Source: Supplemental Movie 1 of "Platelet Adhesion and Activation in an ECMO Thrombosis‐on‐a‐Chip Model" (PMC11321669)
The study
The authors build microfluidic channels whose base is a plastic used in ECMO (extracorporeal membrane oxygenation) circuits, either polyvinyl chloride (PVC, tubing) or polycarbonate (PC, connectors). They draw human whole blood through them at ECMO-relevant flow conditions and film the plastic surface by confocal microscopy.

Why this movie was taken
It belongs to the continuous-flow experiments in straight channels (250 µm wide, 100 µm high). Citrated blood from healthy donors is used; platelets are labelled with the dye DiOC6(3), shown in cyan. Five panels side by side, left to right, show target wall shear rates of 500, 1000, 2000, 3000 and 5000 s-1. The black bands at top and bottom lie outside the channel. The caption does not say whether the base is PVC or PC. The printed clock runs from 00:00 to 09:58 (min:s), about 2 s per distinct frame. Channels were primed with saline before blood was added. Scale bar 50 µm.

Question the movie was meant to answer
Does shear rate affect how many platelets adhere to the plastic over 10 min, and where across the channel they adhere?

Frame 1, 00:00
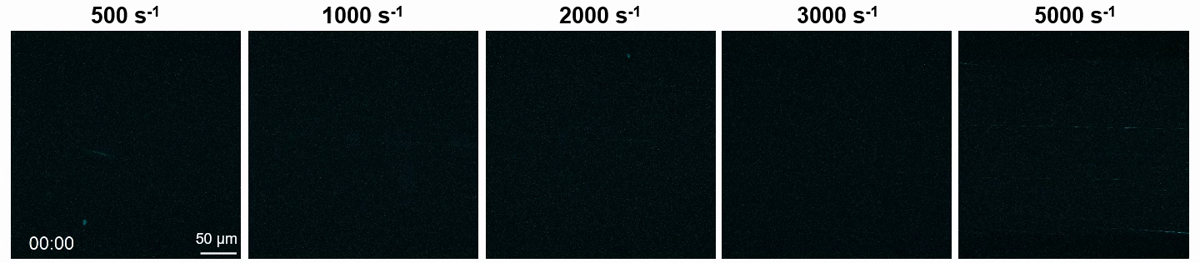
Platelets are being tested here for their ability to settle on a bare plastic with no endothelium to keep them quiet. From other work, plasma proteins, fibrinogen above all, adsorb to such plastics within seconds. Platelets then bind the fibrinogen through integrin αIIbβ3, while GPIb can catch von Willebrand factor, a bond that matters more as shear rises. Red cells crowd the channel core and push platelets toward the walls, so faster flow delivers more of them, but it also shortens contact time and pulls harder on each bond. The five shear rates probe that balance. Citrate chelates calcium, so thrombin and fibrin should contribute little, and low calcium may also weaken integrin binding.

At 00:00 almost no platelets are visible at any shear. Only isolated DiOC6(3)-positive specks sit at 500 and 2000 s⁻¹, perhaps first-arriving platelets or dust; one frame cannot show that they are attached. The short oblique streak at 500 s⁻¹ and the thin, broken lines along the channel at 5000 s⁻¹ are probably labelled cells smeared by their motion during the scan, passing rather than adhering, so labelled blood seems to be reaching at least these channels. From 500 to 3000 s⁻¹ the channel edges cannot be made out, so the near-empty fields may hold mostly saline or lie out of focus, and the plastic is not proven bare.

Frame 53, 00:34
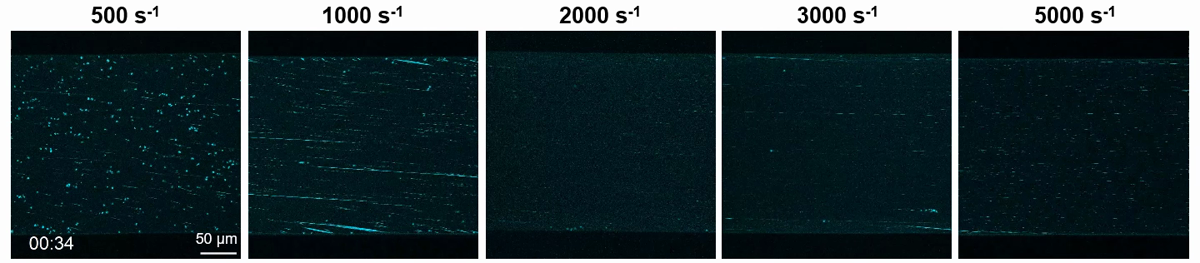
Platelets are now reaching the plastic at every shear, and at 500 s⁻¹ most that look compact are staying. Rounded DiOC6(3)-positive cells appear there within seconds and become denser through 00:34, spread across the channel width. By 00:32 about three quarters of them are still in place one image later and about two thirds 20 s later, far above chance overlap, so these cells are tethered, probably on adsorbed fibrinogen, where gentle flow leaves time for αIIbβ3 to bind.

At 1000 s⁻¹ most cells are long streaks, so delivery is plentiful but capture still sparse; the thick, bright streaks could be leukocytes, which this dye also stains. At 3000 s⁻¹ passing dashes dominate, yet a few compact cells hold still from the first clear view at 00:12, one of them mid-channel, and a short row forms by 00:34 about 30 µm from one side wall. High shear therefore allows rare firm footholds very early. At 5000 s⁻¹ only passing dashes are seen; their length is not a speed gauge, because a fast cell may cross only a few scan lines.

At 2000 s⁻¹, passing cells peak near 00:10, then vanish along with the channel edges before the edges return. A speck seen at the start stays visible meanwhile, so the focal plane probably shifted; nothing shows detachment.

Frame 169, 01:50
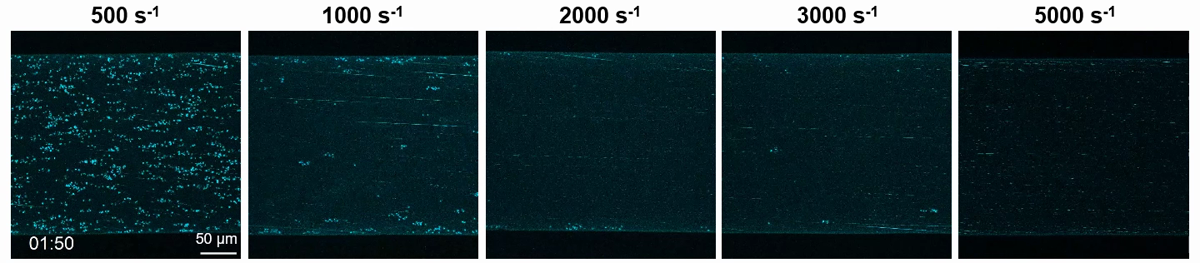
Platelets at 500 s⁻¹ are now accumulating, not just passing: the DiOC6(3)-positive cover thickens about fourfold since 00:34, at a steady pace and across the width. New cells increasingly sit in short groups elongated along the flow, with bare plastic between. An attached platelet probably slows and catches others in its wake, through fibrinogen bridging αIIbβ3 and perhaps released ADP, although clustered protein patches could look similar.

At 1000 s⁻¹ adhesion has begun too, but mainly beside the side walls, with a few clusters mid-channel. At 2000 and 3000 s⁻¹ sparse deposits hug the edges. The mid-channel foothold at 3000 s⁻¹, in place since about 00:12, has become a group of a few cells, so it is truly attached. In a rectangular channel, shear on the base falls near the corners, so platelets there probably feel less pull and linger longer; for laminar flow in this channel, shear 10 µm from the side wall should be only about 40% of the mid-channel value. Sidewall chemistry could also contribute.

At 5000 s⁻¹ only passing cells can be seen, but the brightness of this field keeps changing and goes nearly blank near 01:24. The focus is probably not held on the plastic, so sparse attached cells could be missed.

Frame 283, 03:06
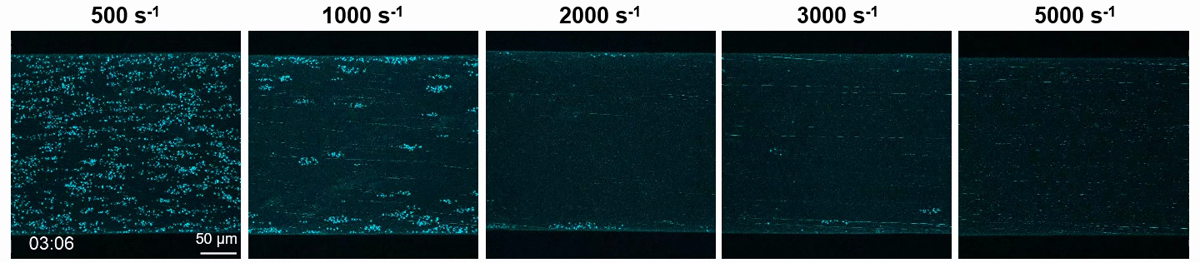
Platelets at 1000 s⁻¹ are now recruiting mainly onto existing deposits: stable cover almost triples from 01:50 to 03:06 as mid-channel clusters hold their positions while gaining cells and lengthening along the flow, and the side-wall bands fill in. Most plastic between them stays bare despite passing streaks, so initial capture is probably the limiting step. Once one platelet holds, fibrinogen bridges and perhaps released ADP would make its neighbourhood stickier, with slower flow in its wake.

At 500 s⁻¹ first capture is easier, so many small groups thicken and begin to merge across the whole width. At 2000 s⁻¹ deposits remain small but more than double, beside both side walls with one ahead, and at 3000 s⁻¹ they grow by over half, again near both walls. This keeps to the lower-shear margins; the small central group at 3000 s⁻¹ persists but barely grows.

At 5000 s⁻¹ a few compact cells appear together at about 02:46, when the background brightens and passing dashes fade, which suggests that focus has reached the plastic. Sparse platelets may therefore have attached earlier, unseen. They disappear at 03:06 as that field dims again, so their loss cannot be read as detachment.

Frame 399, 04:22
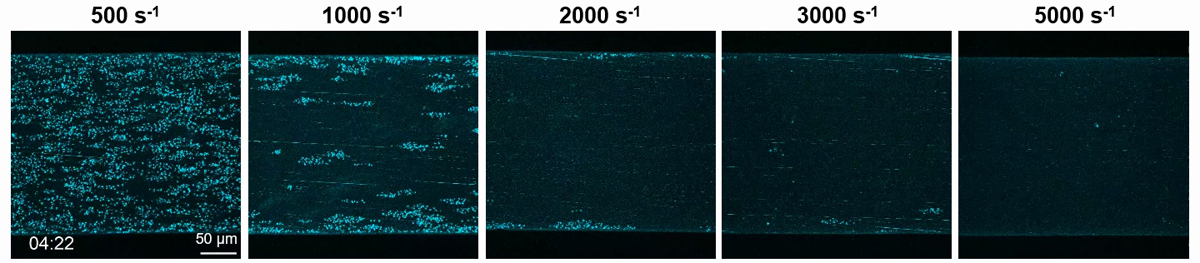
At high shear, mid-channel platelets seem to fail at recruitment as well as at first capture. At 5000 s⁻¹, the compact DiOC6(3)-positive cell or tiny aggregate first seen at about 02:46 is back at the same mid-channel spot when focus recovers and holds to 04:22, so firm attachment is possible there, yet it gathers no visible neighbours. The central group at 3000 s⁻¹ likewise persists with little gain. Fast flow probably dilutes any released ADP and shortens contact below what αIIbβ3 needs to bridge fibrinogen.

Nearer the side walls, recruitment does proceed. At 3000 s⁻¹ a deposit about 15 µm from one wall keeps one end fixed and lengthens by about 15 µm at the other. At 2000 s⁻¹ deposits grow by roughly two thirds beside both walls, and at 5000 s⁻¹ a first cell sticks against one wall just after 04:00. All this favours the likely low-shear corners.

At 1000 s⁻¹, established clusters keep lengthening along the flow and the side-wall bands thicken.

At 500 s⁻¹ new platelets fill gaps between anchored groups, linking them into bands. Most cells remain individually distinguishable, suggesting spreading surface coverage more than tall thrombi, though one focal plane cannot show height.

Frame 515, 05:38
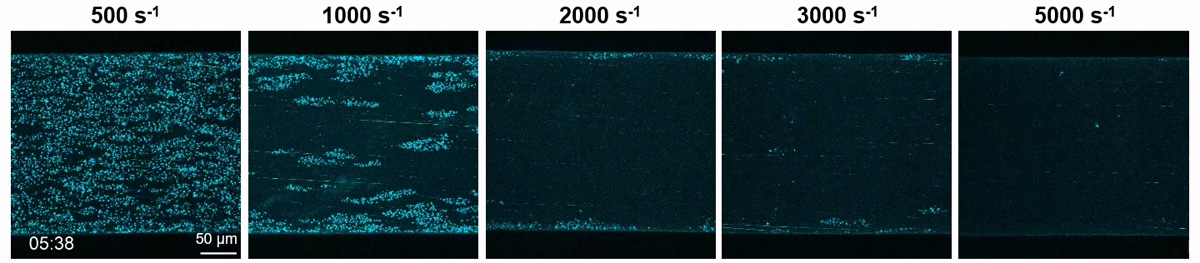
Platelets are still growing mainly from existing footholds, and the attachments look durable. At 500 s⁻¹ groups hold their places while cells fill in beside them, yet several bare lanes along the flow stay open, though narrower, from 04:22 to 05:38. Capture is therefore uneven even where it is easiest: neighbours probably help newcomers stick, or the adsorbed protein is patchy. At 1000 s⁻¹ clusters lengthen and some near one side wall join, with few new mid-channel sites and no visible loss of whole clusters, consistent with firm αIIbβ3 bonds.

At 2000 s⁻¹ the lagging side wall catches up, and at 3000 s⁻¹ deposits grow by about three quarters near both walls. That fits lower shear in both corners, though sidewall chemistry remains possible. The 3000 s⁻¹ central group also gains a cell at one end near 05:15. At 5000 s⁻¹ the isolated mid-channel spot persists without growing, but the cell beside one side wall has become a row of three.

GPIb capture by von Willebrand factor on collagen helps platelets adhere at high shear (PMC10377430), and nothing here shows a comparable gain. Pure fibrinogen is not a simple match either: on fibrinogen-coated glass, adhesion stayed level or rose up to about 1500 s⁻¹ (PMC13365112, PMC1868016), in blood without calcium chelation. Sparser adsorbed protein or low calcium may make capture here more sensitive to shear; the movie cannot identify the ligand.

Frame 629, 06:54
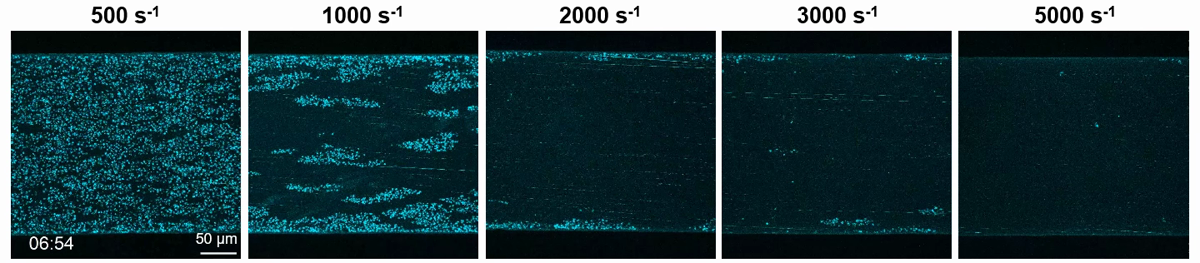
Platelets at 500 s⁻¹ are now closing the bare lanes that stayed open earlier: open plastic shrinks to about a third of its area from 05:38 to 06:54 as DiOC6(3)-positive cells fill in between anchored groups. The plastic there was therefore slower to capture platelets rather than unable to, which weakens permanently non-adhesive patches as the explanation and favours help from attached neighbours. Most cells still appear as separate dots, so much of the growth looks like sideways filling of a layer. Citrate may be limiting stacking by blunting thrombin and activation, but height remains unmeasured.

At 1000 s⁻¹ platelets add at about the same pace as before, and stable cover rises by roughly a third, almost all on existing clusters, leaving wide bare areas between them. A few separate cells also line up on one bare mid-channel stretch.

At 2000 s⁻¹ passing cells become visible mid-channel again by 06:40 to 06:54, probably helped by a slight focus change, yet no new central deposit forms, so capture looks limiting. At 3000 s⁻¹ cover rises by nearly half, near the walls and also in the central group, which stretches into a row about 50 µm long. At 5000 s⁻¹ the isolated mid-channel spot does not grow, but the side-wall row lengthens from three cells to about seven from 05:45 on, so recruitment is possible there in the corner.

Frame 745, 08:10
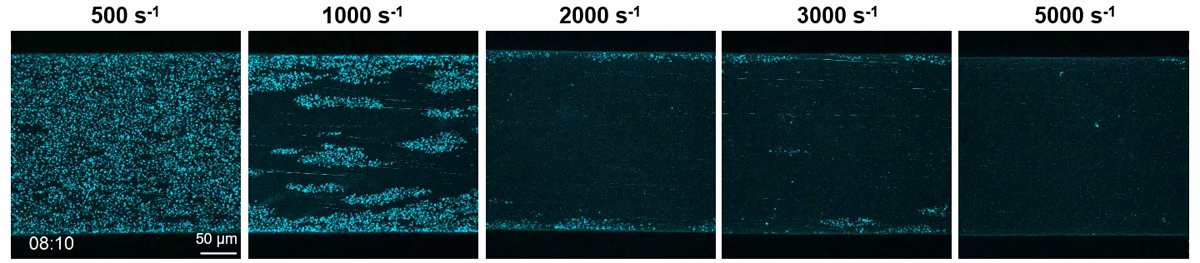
Platelets at 1000 s⁻¹ are still extending the clusters they already built, and the growth is lopsided. Several mid-channel clusters keep one end almost fixed while the other lengthens by up to about 10 µm, a few cells, as expected if anchored platelets catch newcomers in their slower wake. The clusters beside one side wall join into a more continuous band. Three cells already lined up on a bare mid-channel stretch are joined by others by about 07:30 and become a small group, so new footholds are rare but still possible. Passing cells cross the bare plastic throughout, again pointing to capture rather than supply as the limit.

At 3000 s⁻¹ the central row adds cells, and some attached platelets now creep: one shifts about 8 µm along the row while the first cell of the row stays put. Creep can only be dragged with the flow, and it points toward the end where clusters grow, so that end is very probably downstream. Bonds at this shear seem to slip or be remade rather than simply hold.

At 500 s⁻¹ the remaining bare lanes shrink to short gaps. The exposed plastic is running out, so further adhesion there should increasingly depend on platelet-platelet binding, although one focal plane cannot show stacking.

Platelets beside the side walls grow by about a fifth at 2000 s⁻¹ and about a third at 3000 s⁻¹. At 5000 s⁻¹ the mid-channel spot still recruits nobody, and the side-wall row gains little.

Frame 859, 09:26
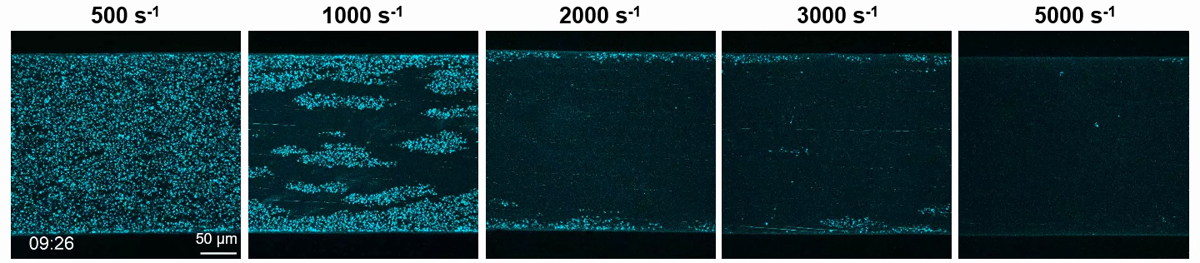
Platelets at 1000 s⁻¹ continue their slow, one-ended recruitment. A short mid-channel cluster keeps one end fixed while the other advances by about 10 µm, nearly closing the gap to its larger neighbour, and two other clusters lengthen by about 17 µm toward the same, probably downstream, side. That shared direction supports capture in a wake. The small mid-channel group formed most recently also gains a few cells at that end, so even a young foothold grows once several cells hold.

At 500 s⁻¹, cover rises at less than half its previous pace and only small gaps remain, consistent with exposed plastic running out. Any stacking could go unseen in one focal plane.

At 2000 and 3000 s⁻¹ the near-wall deposits still enlarge by 15 to 20%, a relative gain close to that at 1000 s⁻¹ though from far less cover, while streaking cells cross the 3000 s⁻¹ field mid-channel without sticking. Attached platelets in the central row at 3000 s⁻¹ keep creeping downstream by several micrometres, and that row adds little. At 5000 s⁻¹ the mid-channel spot holds without visible growth and the side-wall row has stopped lengthening: the bonds endure, but recruitment is scarce.

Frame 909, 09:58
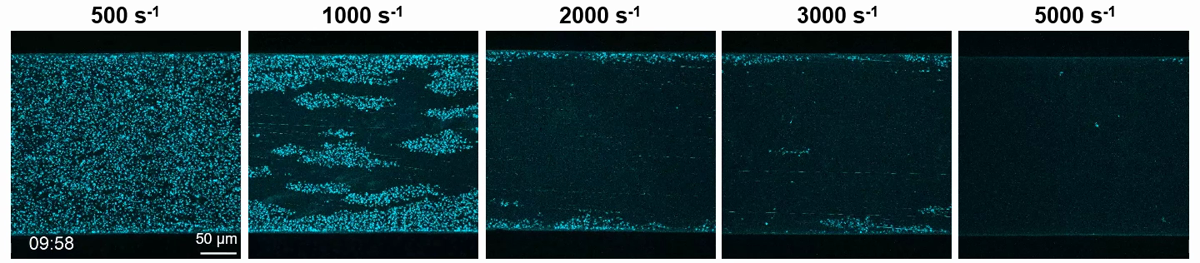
Adherent platelets hold their ground over these last 32 s, and recruitment continues in places. At 1000 s⁻¹ most cluster outlines stay almost the same, but the youngest mid-channel group adds several cells at its downstream end in the first few seconds, lengthening by about 10 µm, and a larger cluster edges forward too. Streaking cells keep crossing the bare plastic. Cells also pass mid-channel at 2000 and 3000 s⁻¹ without sticking, so arrival continues and capture still looks limiting. This interval is too short to call a plateau, and at 1000 s⁻¹ there is no sign of one.

By the end, platelet cover falls steeply with shear and its pattern changes: nearly continuous at 500 s⁻¹, mid-channel islands plus side-wall bands over about a third of the base at 1000 s⁻¹, and mainly near-wall deposits over about 6% at 2000 and 4% at 3000 s⁻¹. At 5000 s⁻¹, well under 1% is covered, by isolated cells and a short row in one corner. Laminar flow should reduce base shear to roughly 40 to 50% of its central value 10 to 15 µm from a side wall, so deposits there at 2000 and 3000 s⁻¹ may experience about 1000 s⁻¹. Shorter contact and greater drag probably outweigh faster delivery here, although one run per shear cannot exclude differences between channels or blood samples.

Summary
Platelets from flowing citrated blood attached to bare plastic, probably through αIIbβ3 on adsorbed fibrinogen, and early arrivals then appeared to help later ones stick. At 500 s⁻¹, compact platelets appeared within seconds and most stayed; they formed groups elongated along the flow by 01:50, then filled the lanes between them (05:38 to 08:10) into a nearly continuous cover that slowed as bare plastic ran out. At 1000 s⁻¹, footholds were rarer; platelets added mainly to these at a fairly steady pace, building mid-channel islands and side-wall bands that were still extending at 09:30. At 2000 and 3000 s⁻¹, deposits grew throughout near both side walls, although cells kept passing mid-channel; a few footholds at 3000 s⁻¹ were in place by 00:12. At 5000 s⁻¹, one mid-channel spot held from about 02:46, when focus reached the plastic, to 09:58 without growth, while a short row beside one wall grew from about 04:05 to 07:00. Capture and recruitment, more than arrival, therefore seem to fail as shear rises; drag and short contact probably explain this, but bond types were not labelled.

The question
Yes for these runs: platelet cover after 10 min falls steeply, to roughly 60, 35, 6, 4 and under 1% of the imaged base from 500 to 5000 s⁻¹ (threshold estimates). Adhesion retreats from the whole width (500), to islands plus side-wall bands (1000), to mainly near the side walls (2000 and 3000), to isolated cells and one corner row (5000). The ranking is already present at 01:50 for 500 to 3000 s⁻¹, with 2000 above 3000 s⁻¹ from then on. As a general answer it is partial: there is one run per shear, donor matching and plastic are unstated, early focus shifts hide sparse cells, and one plane cannot count stacked platelets. The trend also differs from fibrinogen-coated glass, where adhesion stayed level or rose up to about 1500 s⁻¹ in blood without calcium chelation (PMC13365112, PMC1868016), so fibrinogen alone may not explain it.

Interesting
First, islands at 1000 s⁻¹ and deposits at 3000 s⁻¹ lengthen from one end while the other stays fixed, through most of the movie. Platelets in the central row at 3000 s⁻¹ creep the same way, one by about 20 µm after 06:30, and streaks tilt as in another movie of this study with a flow arrow, so the growing end is very probably downstream. Capture in the wake of attached platelets is likely but untested. Reverse the flow midway, and block P2Y12 or αIIbβ3.

Second, the mid-channel spot at 5000 s⁻¹ stays attached yet gathers no neighbours, while a row in one corner recruits to about seven cells and then stops. Firm adhesion and recruitment may be separable, with local shear setting the second; deposits near the walls at 2000 and 3000 s⁻¹ may sit at about 1000 s⁻¹. The spot's identity is uncertain, since DiOC6(3) also stains leukocytes. Label CD41, CD45 and P-selectin, then lower the shear or add ADP and see whether it grows.

Third, lanes at 500 s⁻¹ that stayed open until about 05:38 later filled, and most cells remained distinguishable. This suggests delayed, neighbour-assisted capture and sideways spread, with moderate confidence; stacking is unmeasured. Map adsorbed fluorescent fibrinogen beforehand, take z-stacks, and compare with recalcified blood, using a thrombin inhibitor as control.

